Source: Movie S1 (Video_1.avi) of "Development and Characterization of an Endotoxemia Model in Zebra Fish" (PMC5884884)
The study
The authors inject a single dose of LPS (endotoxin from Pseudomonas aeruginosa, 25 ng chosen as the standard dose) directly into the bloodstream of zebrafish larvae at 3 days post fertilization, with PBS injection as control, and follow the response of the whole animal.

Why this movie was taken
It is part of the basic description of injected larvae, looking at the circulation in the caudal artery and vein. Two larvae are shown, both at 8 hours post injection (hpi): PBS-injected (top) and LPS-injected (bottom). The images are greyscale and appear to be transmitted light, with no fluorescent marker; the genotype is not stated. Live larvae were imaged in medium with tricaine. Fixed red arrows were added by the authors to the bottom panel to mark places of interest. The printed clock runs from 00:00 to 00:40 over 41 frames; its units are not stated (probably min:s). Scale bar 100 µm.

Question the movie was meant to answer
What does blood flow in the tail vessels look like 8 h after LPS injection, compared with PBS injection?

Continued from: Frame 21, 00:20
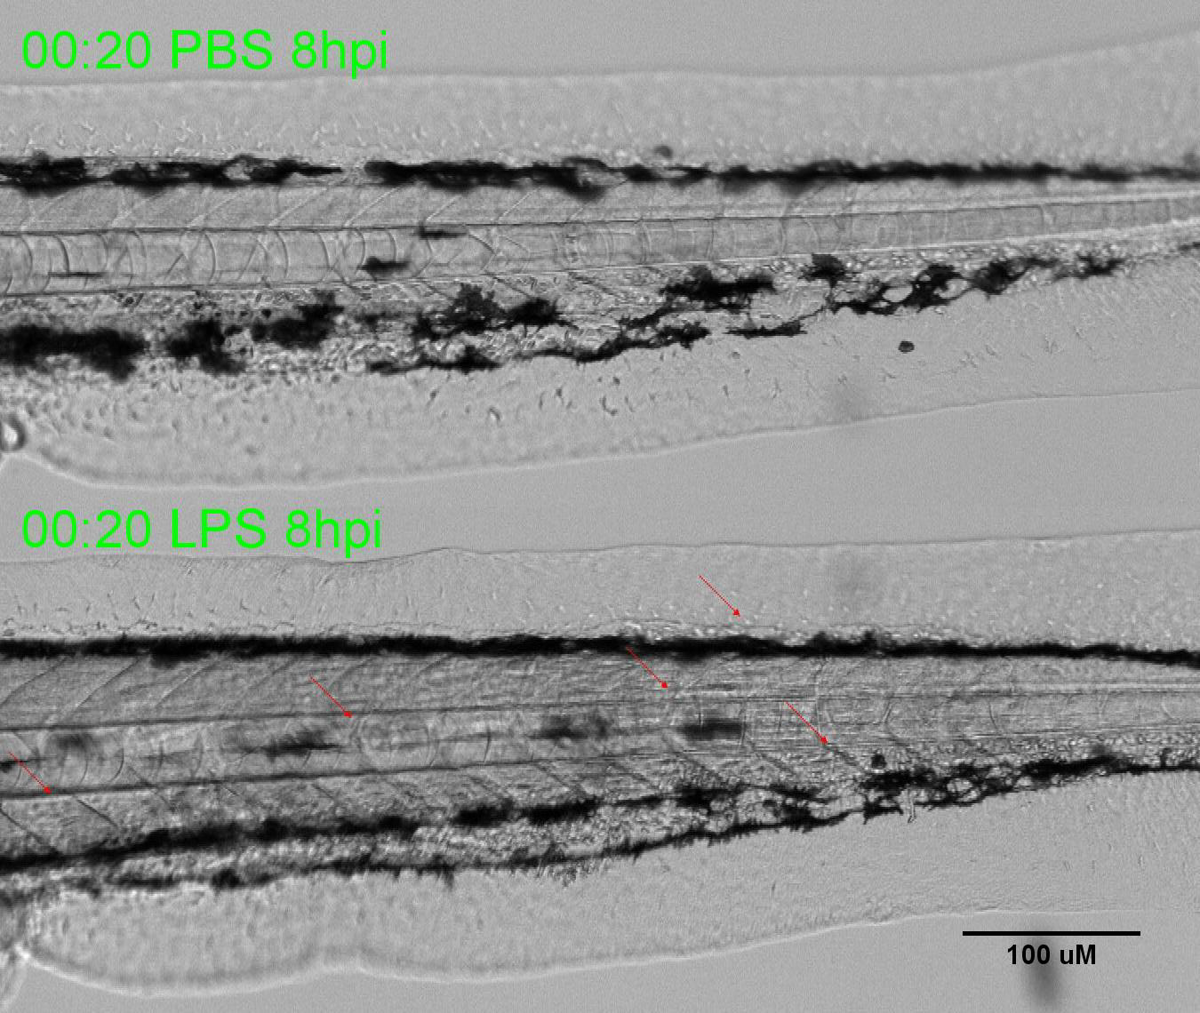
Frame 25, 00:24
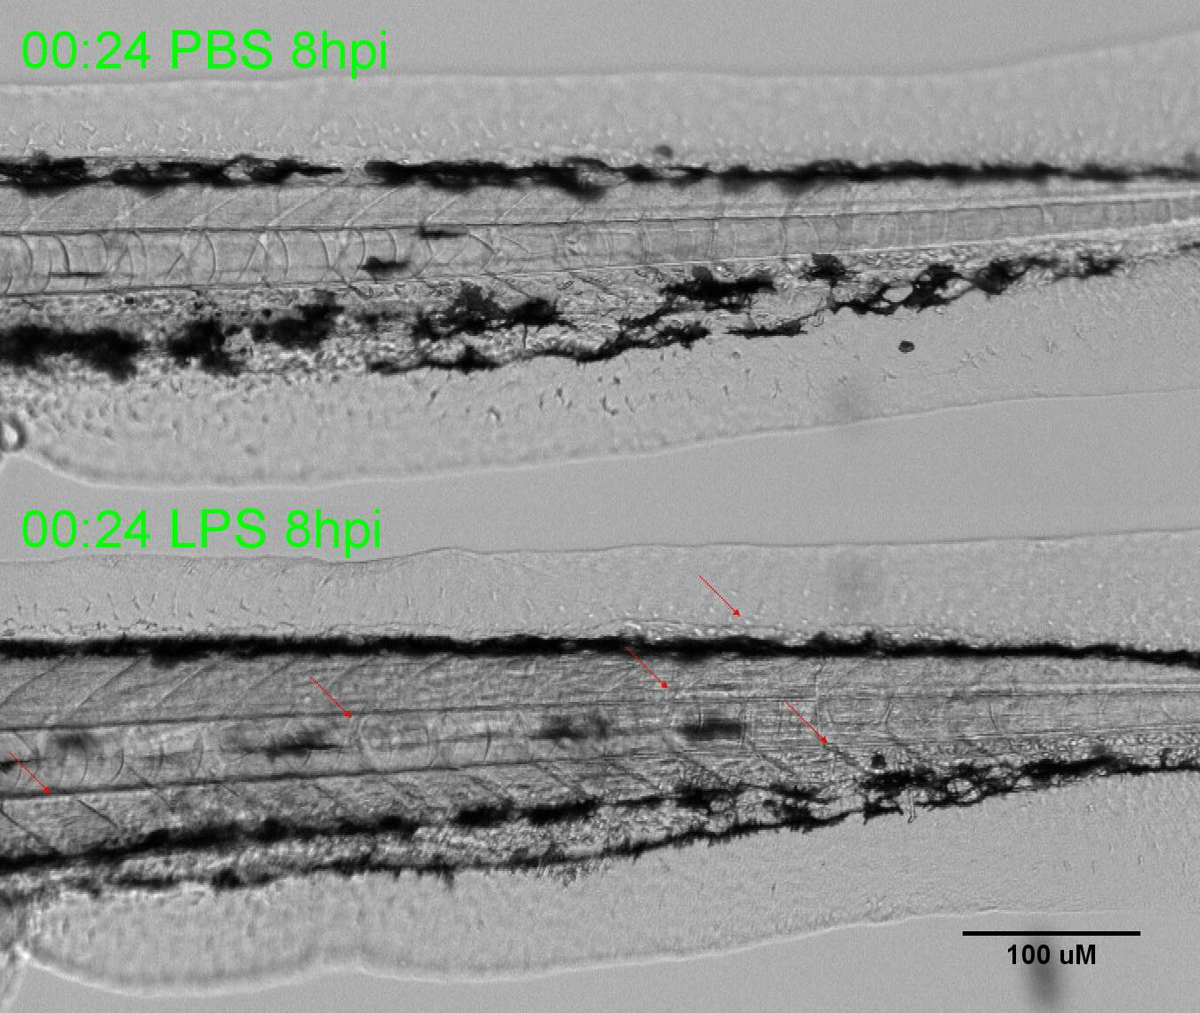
Red cells are still passing through the control tail, with no sign of the flow failing. Beneath the PBS larva's notochord, several small, outlined oval bodies with gaps between them now lie along the caudal artery, where the preceding moments showed different arrangements. Their shape fits the flattened, nucleated red cells of fish, probably caught at a slow phase of the heartbeat. The more tightly packed vein and plexus below have also changed their grain, while pigment and notochord boundaries stay put.

In the LPS larva, the arterial cells near the head end make only about 2 µm of net headway, because recoils undo much of each forward hop. The isolated cell that had been travelling farther along stops advancing tailward and rounds up against the underside of the notochord, perhaps at the mouth of a side branch. Continued rocking says that some pulse still reaches the tail, so the heart has probably not stopped. It does not separate weak pumping from a block farther along, since either would leave cells swinging with little net progress. The ventral strip still shows no turnover.

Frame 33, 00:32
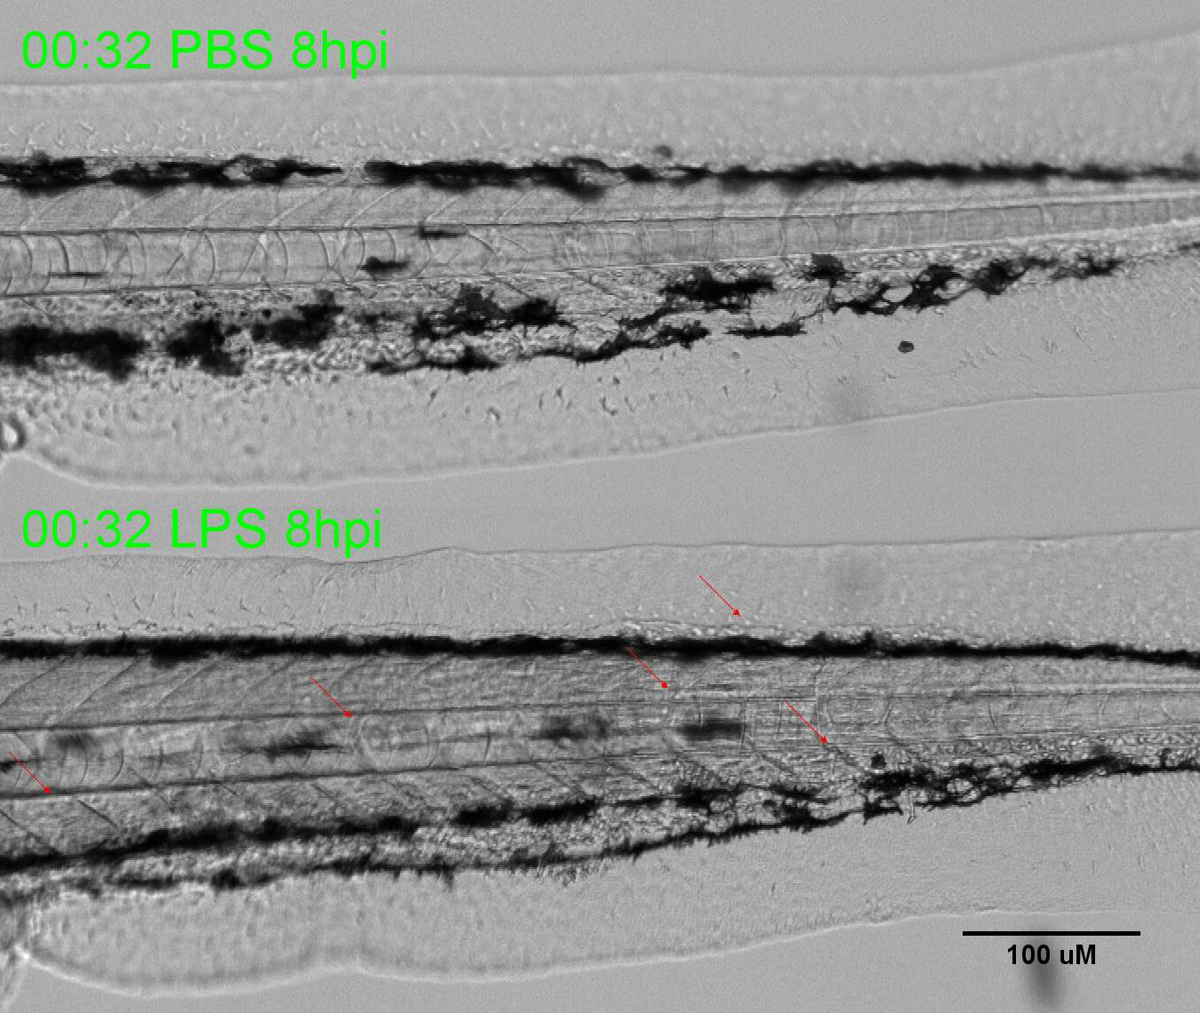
The control larva keeps its tail circulation at the same steady level. Rounded bodies beneath the PBS larva's notochord, probably red cells, have changed their arrangement again. The grain also shifts in the narrow far end of the vessel band, near where the artery turns back into the vein, so blood probably reaches the end of the circuit. The melanophores and fin-fold cells just beside it stay fixed.

In the LPS larva, one arterial cell leaves the main line: after rounding up beneath the notochord it moves dorsally about 7 µm and reaches the notochord's lower edge, probably entering an intersegmental branch. The cells near the head end creep another 8 µm tailward. The vessels are therefore still open enough in places to pass single cells, but very slowly, with no visible recovery or further decline.

At the arrow along the back, small rounded bodies just outside the dorsal pigment line hold their positions. In the PBS larva, the same line outside the pigment flickers with passing cells, so these are probably blood cells stalled in the dorsal vessel, although resident skin cells cannot be excluded without a label.

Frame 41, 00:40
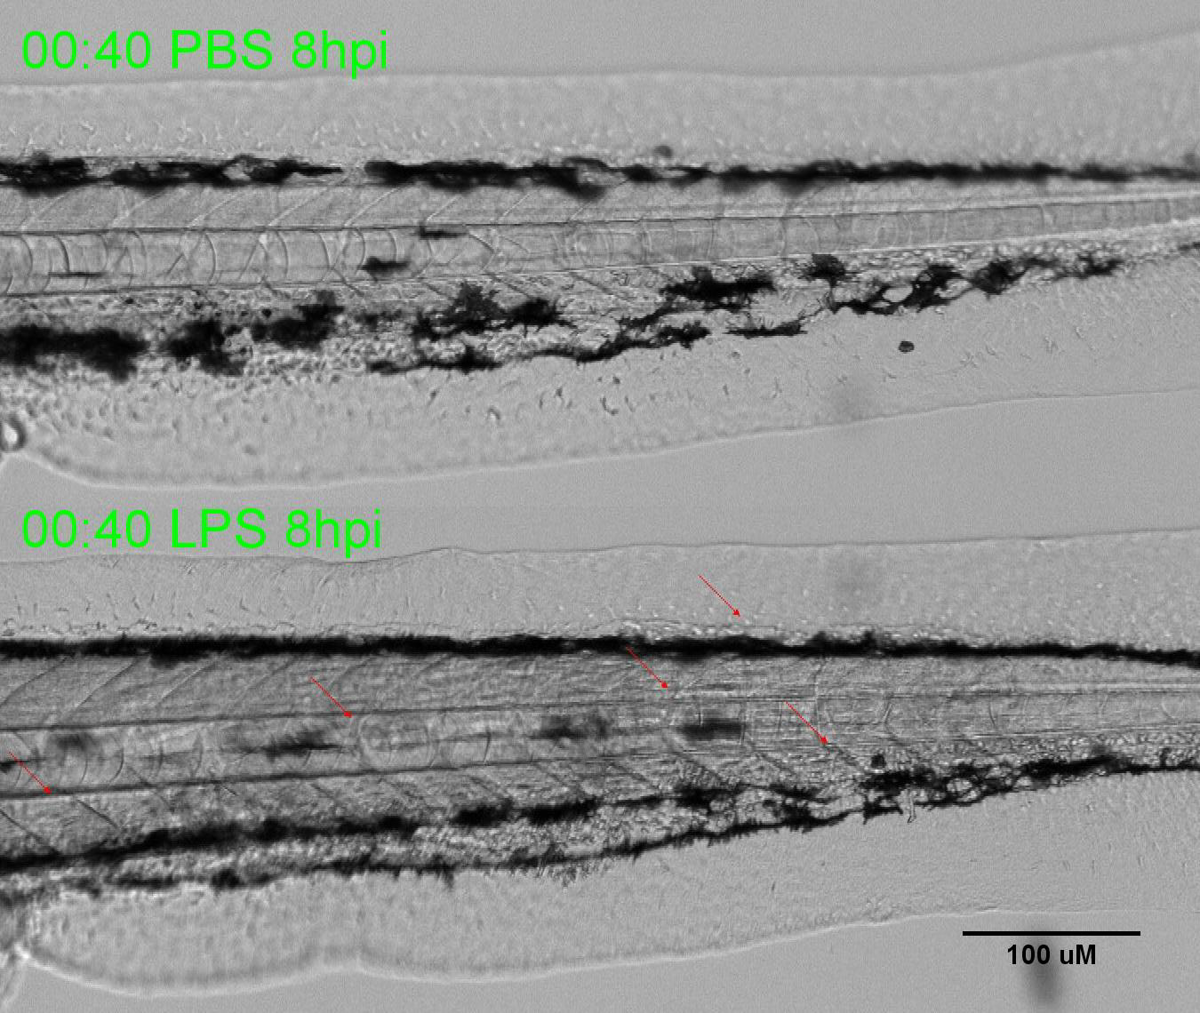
The control larva perfuses its tail to the end of the recording: red cells in the PBS animal's caudal artery and in the vein and plexus below have rearranged again, while the melanophores and fin-fold cells beside them hold still. The vessels stay filled, so inflow and return appear balanced.

The LPS larva ends with its arterial blood still creeping. Near the head end, the three leading cells advance another 8-12 µm and two more now follow. The cell that left the artery climbs about 13 µm farther, across the lower part of the notochord, as blood in an arterial intersegmental vessel should. In the arrowed vessels at the notochord, bodies slide a few micrometres ventrally, toward the vein. Directions are thus normal, but speeds are about 1-2 µm per clock step or less. The ventral strip shows no turnover, and the packed far end of the arterial band barely shifts. The contrast favours near-stalled, pulsating flow 8 hours after endotoxin, already present when filming started.

The cause stays open. A weakened heart, fluid leak with thickened blood, or cells stuck to activated endothelium could all produce this, and separating them would need the heart in view or labelled red cells and leukocytes. Both larvae were in tricaine, so anaesthesia alone is a poor explanation, but one animal per condition cannot show how typical the deficit is.

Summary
The heart pumps nucleated red cells along the caudal artery beneath the notochord, and they return through the caudal vein and plexus. In the PBS larva, this loop kept running from 00:00 to 00:40. Red cells showed as rows of rounded bodies at some moments (00:02, 00:24) and smooth lengthwise texture at others (00:12), probably following the heartbeat. The kymograph, which crosses only this larva, agrees: artery and vein flicker throughout, while notochord, pigment and fin stay as steady bands. Cells also passed through the intersegmental and dorsal vessels.

In the LPS larva, arterial blood was nearly stalled but not stopped. A few separate cells beneath the notochord crept tailward, about 40 µm in the whole recording near the head end and less than 20 µm midway along the tail. They hopped forward and recoiled, often in step at distant sites, as a weak pulse would drive them. One cell left the artery after 00:24 and climbed across the lower notochord, probably in an intersegmental vessel. The ventral strip, where the vein and plexus should lie, showed no turnover, and the packed far end of the arterial band shifted by less than 1 µm. The deficit predates filming and neither recovered nor clearly worsened. Activated endothelium, leaky vessels or a weak heart could cause it, as in other endotoxin models, but none was visible here.

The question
Eight hours after injection, the PBS larva has continuous flow in artery, vein and fine branches, whereas the LPS larva has a slow, pulsating creep of sparse arterial cells and no visible venous return. Compare 00:00, 00:02, 00:12 and 00:24 for the control. For the LPS larva, follow the dark cells beneath the notochord at the head-end arrow through 00:04, 00:12, 00:20 and 00:40. If the clock counts seconds, they average about 1 µm per second, against peak speeds of 1.3-3.1 mm per second reported in normal larvae of this age (PMC9251365). Control cells move too far between frames to give speed or direction, and a beat rate cannot be read from either animal. Resident blood-forming tissue could account for part of the still ventral strip, and one larva per condition cannot show that LPS is the cause.

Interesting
First, the LPS larva's artery is sparsely filled near the head end and packed toward the tail tip. I am confident of the creep, rocking and stillness, less sure that all the packed bodies are blood cells. Persistent rocking means a pulse probably still reaches the tail, so a stopped heart is unlikely; distal blockage and weak pumping both remain possible. Imaging red cells (gata1:DsRed) within labelled endothelium, with heart rate and stroke volume, would separate them.

Second, melanophores form more continuous, denser lines in the LPS larva. Stress hormones could disperse pigment, but a PBS larva in the authors' 24-hour movie has equally continuous dorsal pigment, so individual variation or light adaptation is a good explanation. Imaging the same larvae before and after injection, on a matched background, would test it.

Third, the LPS larva's fin margins undulate and its muscle looks coarser. LPS does cause leak and tail-fin swelling in zebrafish larvae bathed in it (PMC11676162), but mounting or focus could also do this; my confidence is low. An injected fluorescent dextran would test for leak, and a cell-death stain for damage, in many larvae over time.

